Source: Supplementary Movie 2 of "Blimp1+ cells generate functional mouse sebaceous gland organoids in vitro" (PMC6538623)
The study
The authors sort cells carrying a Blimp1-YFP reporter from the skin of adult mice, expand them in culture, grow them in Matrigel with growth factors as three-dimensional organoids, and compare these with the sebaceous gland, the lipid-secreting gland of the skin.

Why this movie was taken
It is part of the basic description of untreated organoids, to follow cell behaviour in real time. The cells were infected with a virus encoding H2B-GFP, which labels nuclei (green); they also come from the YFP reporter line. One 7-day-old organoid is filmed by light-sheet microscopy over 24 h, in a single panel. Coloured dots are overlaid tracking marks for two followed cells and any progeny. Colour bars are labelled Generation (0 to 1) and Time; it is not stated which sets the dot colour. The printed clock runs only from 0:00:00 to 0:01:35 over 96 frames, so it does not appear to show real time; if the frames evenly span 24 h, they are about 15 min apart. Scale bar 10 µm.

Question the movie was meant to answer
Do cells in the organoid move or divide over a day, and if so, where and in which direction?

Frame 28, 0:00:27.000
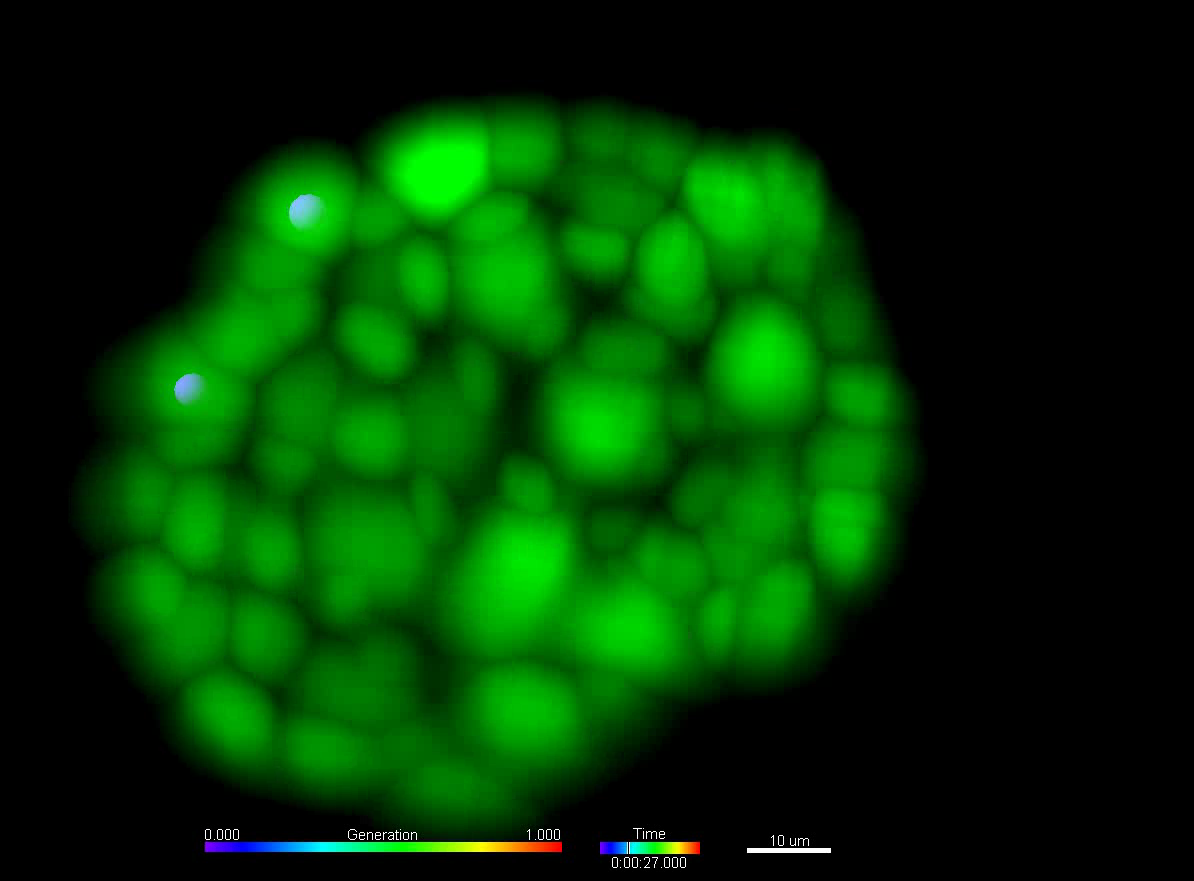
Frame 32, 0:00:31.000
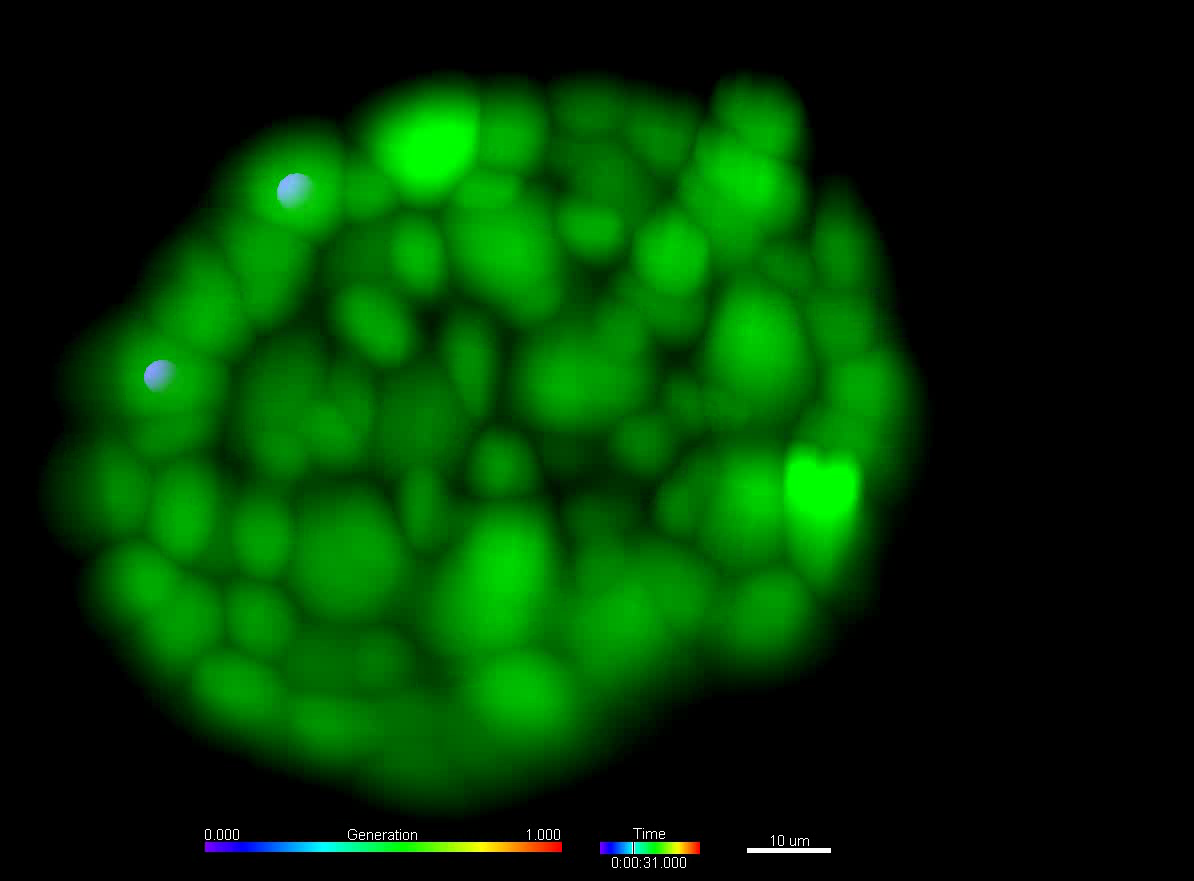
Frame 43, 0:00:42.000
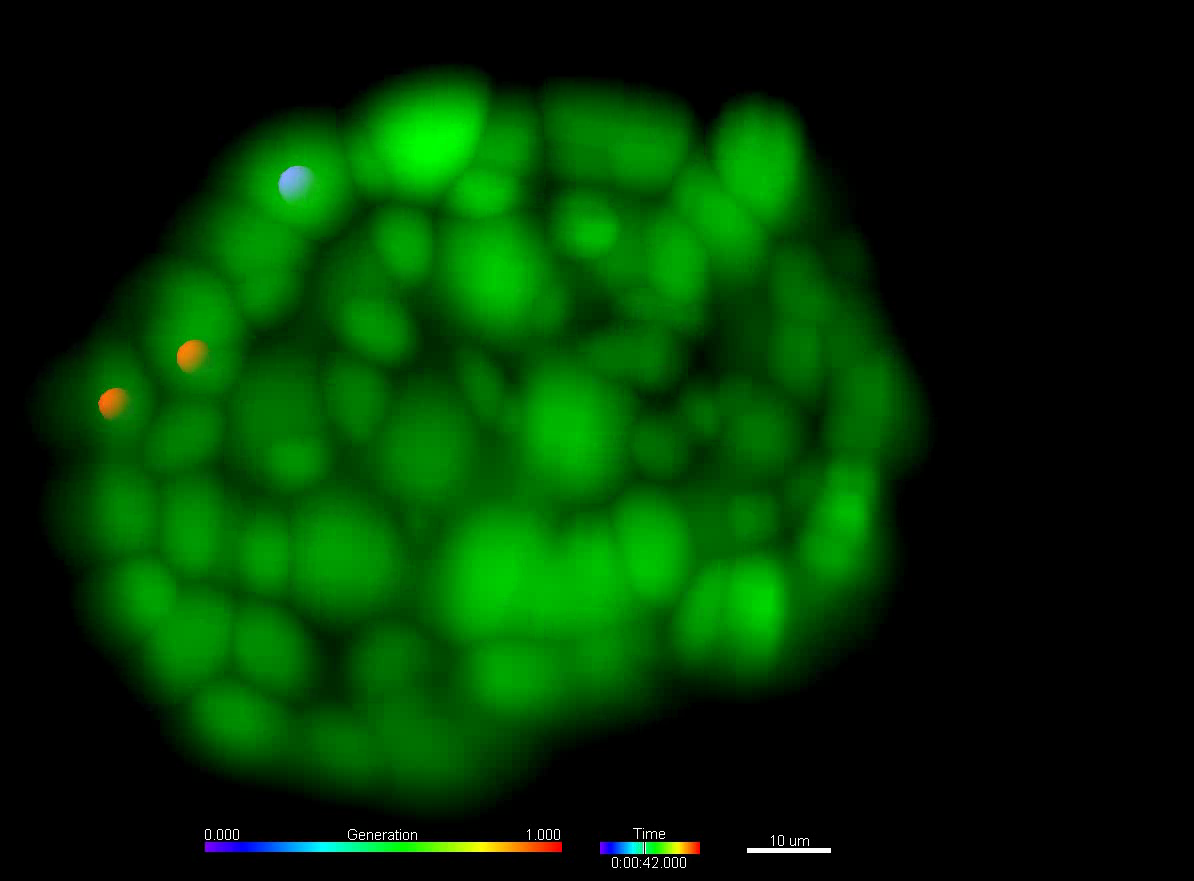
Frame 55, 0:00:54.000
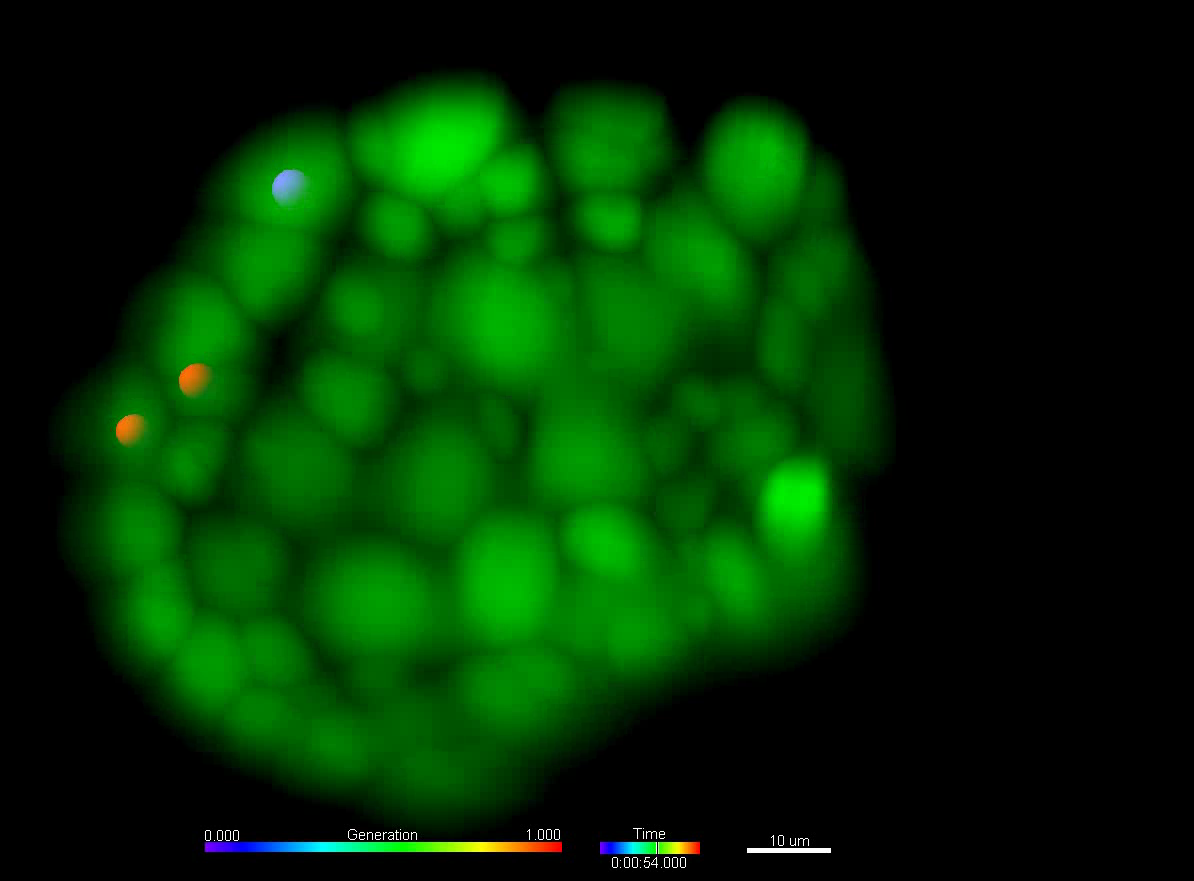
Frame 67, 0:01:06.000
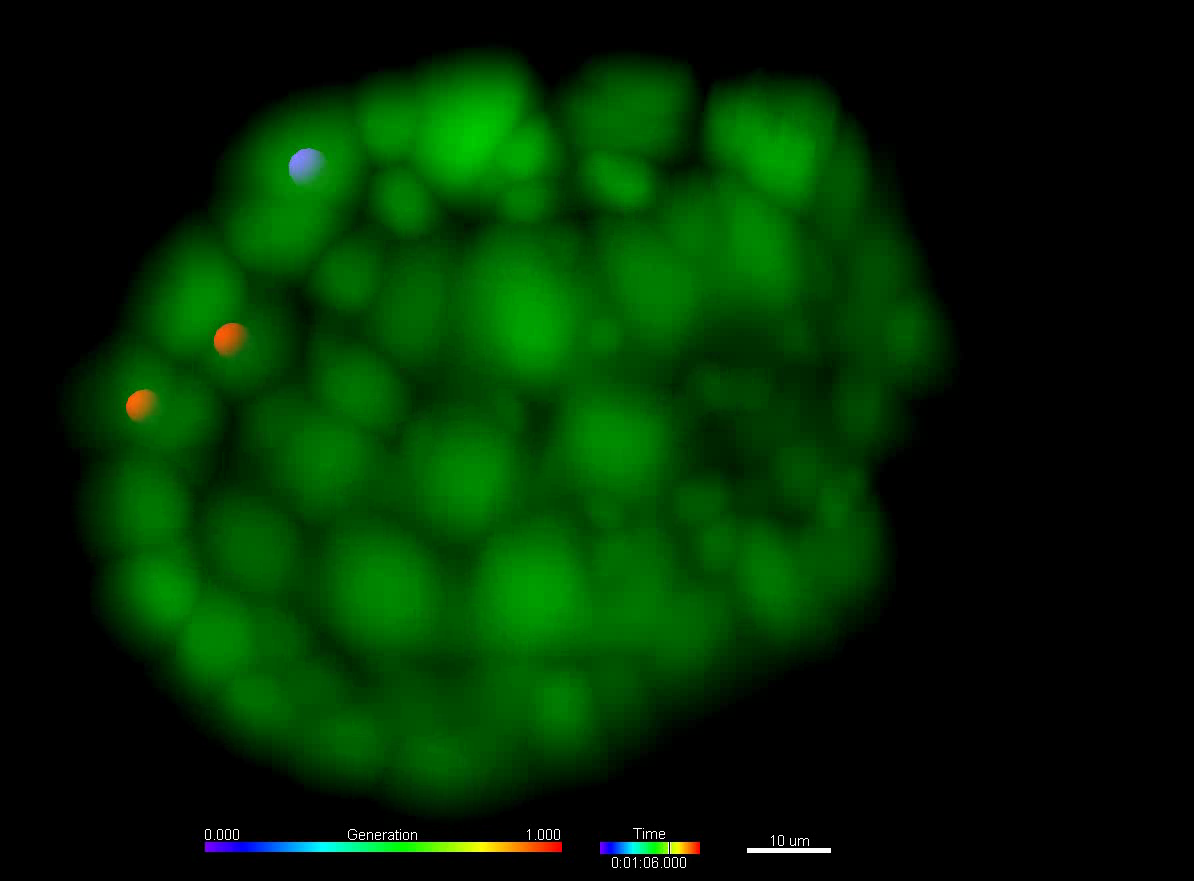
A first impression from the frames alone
Small nuclei accumulate beneath the outer row before the visible divisions there. Seen: around frame 28 one or two small nuclei lie under the bright rim nucleus. By frames 58-60 about four or five distinct small nuclei form a second row there, next to much larger core nuclei. No plate or separating chromatin is seen producing them. Inference: a second layer may be assembling by delamination from the rim, by unseen divisions perpendicular to the image, or by cells migrating from another depth. This is the inward supply of small cells that the tracked daughters do not show, so it bears directly on the movie's question. The notes mention small nuclei coming into view but not a sustained local build-up.

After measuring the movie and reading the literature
Small nuclei under rim: build-up not shown
In one filmed skin-gland organoid five small nuclei form a second row under the outer cells, but three of the five can be followed back to the stated start, untraceable nuclei are at least as common elsewhere, and none is seen leaving the outer row.

The question is whether small nuclei gather under the outer row of a sebaceous organoid before the visible divisions there, as a supply of cells to the interior would require. Where each came from cannot be tested, because only a flattened movie exists.

The second row is really there. By frames 56-60 five small nuclei sit under the long-lived bright rim nucleus, with far larger nuclei beneath. The growth from one or two to five is only partly right. Three of the five can be followed from frame 58 to frame 28 and back, and two of them much earlier: the right one to frame 2, the left one to frame 9. Two appear within the stated window, at about frames 47 and 51; another had appeared at about 25-28. Two different small nuclei went from the same patch at 23-30. By eye the patch holds about four at frame 20, three at 28 and five at 58.

Is this special to the pole? The same tracker loses 3 of 8 nuclei there and 17 of 26 elsewhere going from 58 to 28, and 5 of 10 against 27 of 42 going forward. Some losses are tracker failures, especially on the blurred right, but no excess of newcomers marks this pole.

How do the three newcomers appear? The second could have lain hidden: its predicted spot was brighter than it for frames 22-43. The first is borderline. The third fails the test: its spot was dimmer before, so it moved in or came into focus. A rim nucleus narrows and leaves the view as the last two appear. I saw no condensed plate or separating pair at any of the three, and none of the five followed pole nuclei goes more than 2 µm deeper. Most become shallower while the rest of the organoid does not, which fits local rearrangement better than a uniform change of view; opening notches in the outline exaggerate it.

My best reading is existing cells coming into view with local rearrangement, about 65%. That is inference. Delamination stays possible, chiefly for the third nucleus. The only other movie is a fixed stack.

The paper reports inward passage in general, with BrdU-labelled cells inside at 48-72 h but only outside at 24 h. It does not describe this cluster, and its movie figure marks only the tracked cells. Basal cells moving into the gland is known in vivo. The finding adds little; following the third nucleus in raw stacks would settle what is left.

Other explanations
1. Delamination: rim cells drop inward (about 12%). For: E emerges at the inner edge of R, and a rim nucleus leaves the row at 42-49. Against: that nucleus is not followed into the second row; 0 of 5 round-trip pole tracks go >2 µm deeper. D and E are not covered by those tracks, so they remain open.
2. Unseen divisions along the viewing axis (about 6%). Against: no condensed plate or separating pair seen at B, D or E, 0 of 3; blur limits this.
3. Active migration of inner cells toward this pole or from another depth (about 12%). For: pole nuclei become shallower (median -6.0 or -3.1 µm) while the rest stay at about 0, and E brightens; this pole-specific shift counts against a purely uniform change of view. Against: outline notches open exactly there.
4. Bleaching or display scaling alone (below 5%). Against: R stays 1.4-1.7 times the A/C mean.

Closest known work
Nearest, PMC6538623 (opened): same organoid and movie; inward passage by BrdU at 48-72 h; does not describe this cluster.
PMC9616737 (opened in passages): in mouse sebaceous gland EdU cells are all basal the same day, basal and suprabasal at 11 days; embigin loss speeds the move. Differs: in vivo, fixed tissue, no live tracking.
PMC8163813 (opened in passages): embryonic epidermis, time-lapse on delamination and suprabasal divisions. Different tissue.
PMC11588336 (opened in passages): basal stem cells encase sebocytes; Notch controls differentiation. Background only.
PMC4223714, PMC10115442, PMC13120672: abstracts only, not opened.
Left as new: nothing established; only the unexplained appearance of one nucleus, E.

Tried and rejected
Sector counts of small blobs: first run used a wrong scale (10.2 px/µm; rescaled to 8.3) and its depth window drops B. Watershed counts split single nuclei. Back-tracks of B before about 25, D before 47 and E before 51 jump onto neighbours and were discarded. A masking account of all three newcomers was rejected: clear for one, borderline for one, fails for one. R around frames 72-77 was viewed as a possible radially placed division, but its products could not be assigned. Checks failed on code errors; a check gave no output.

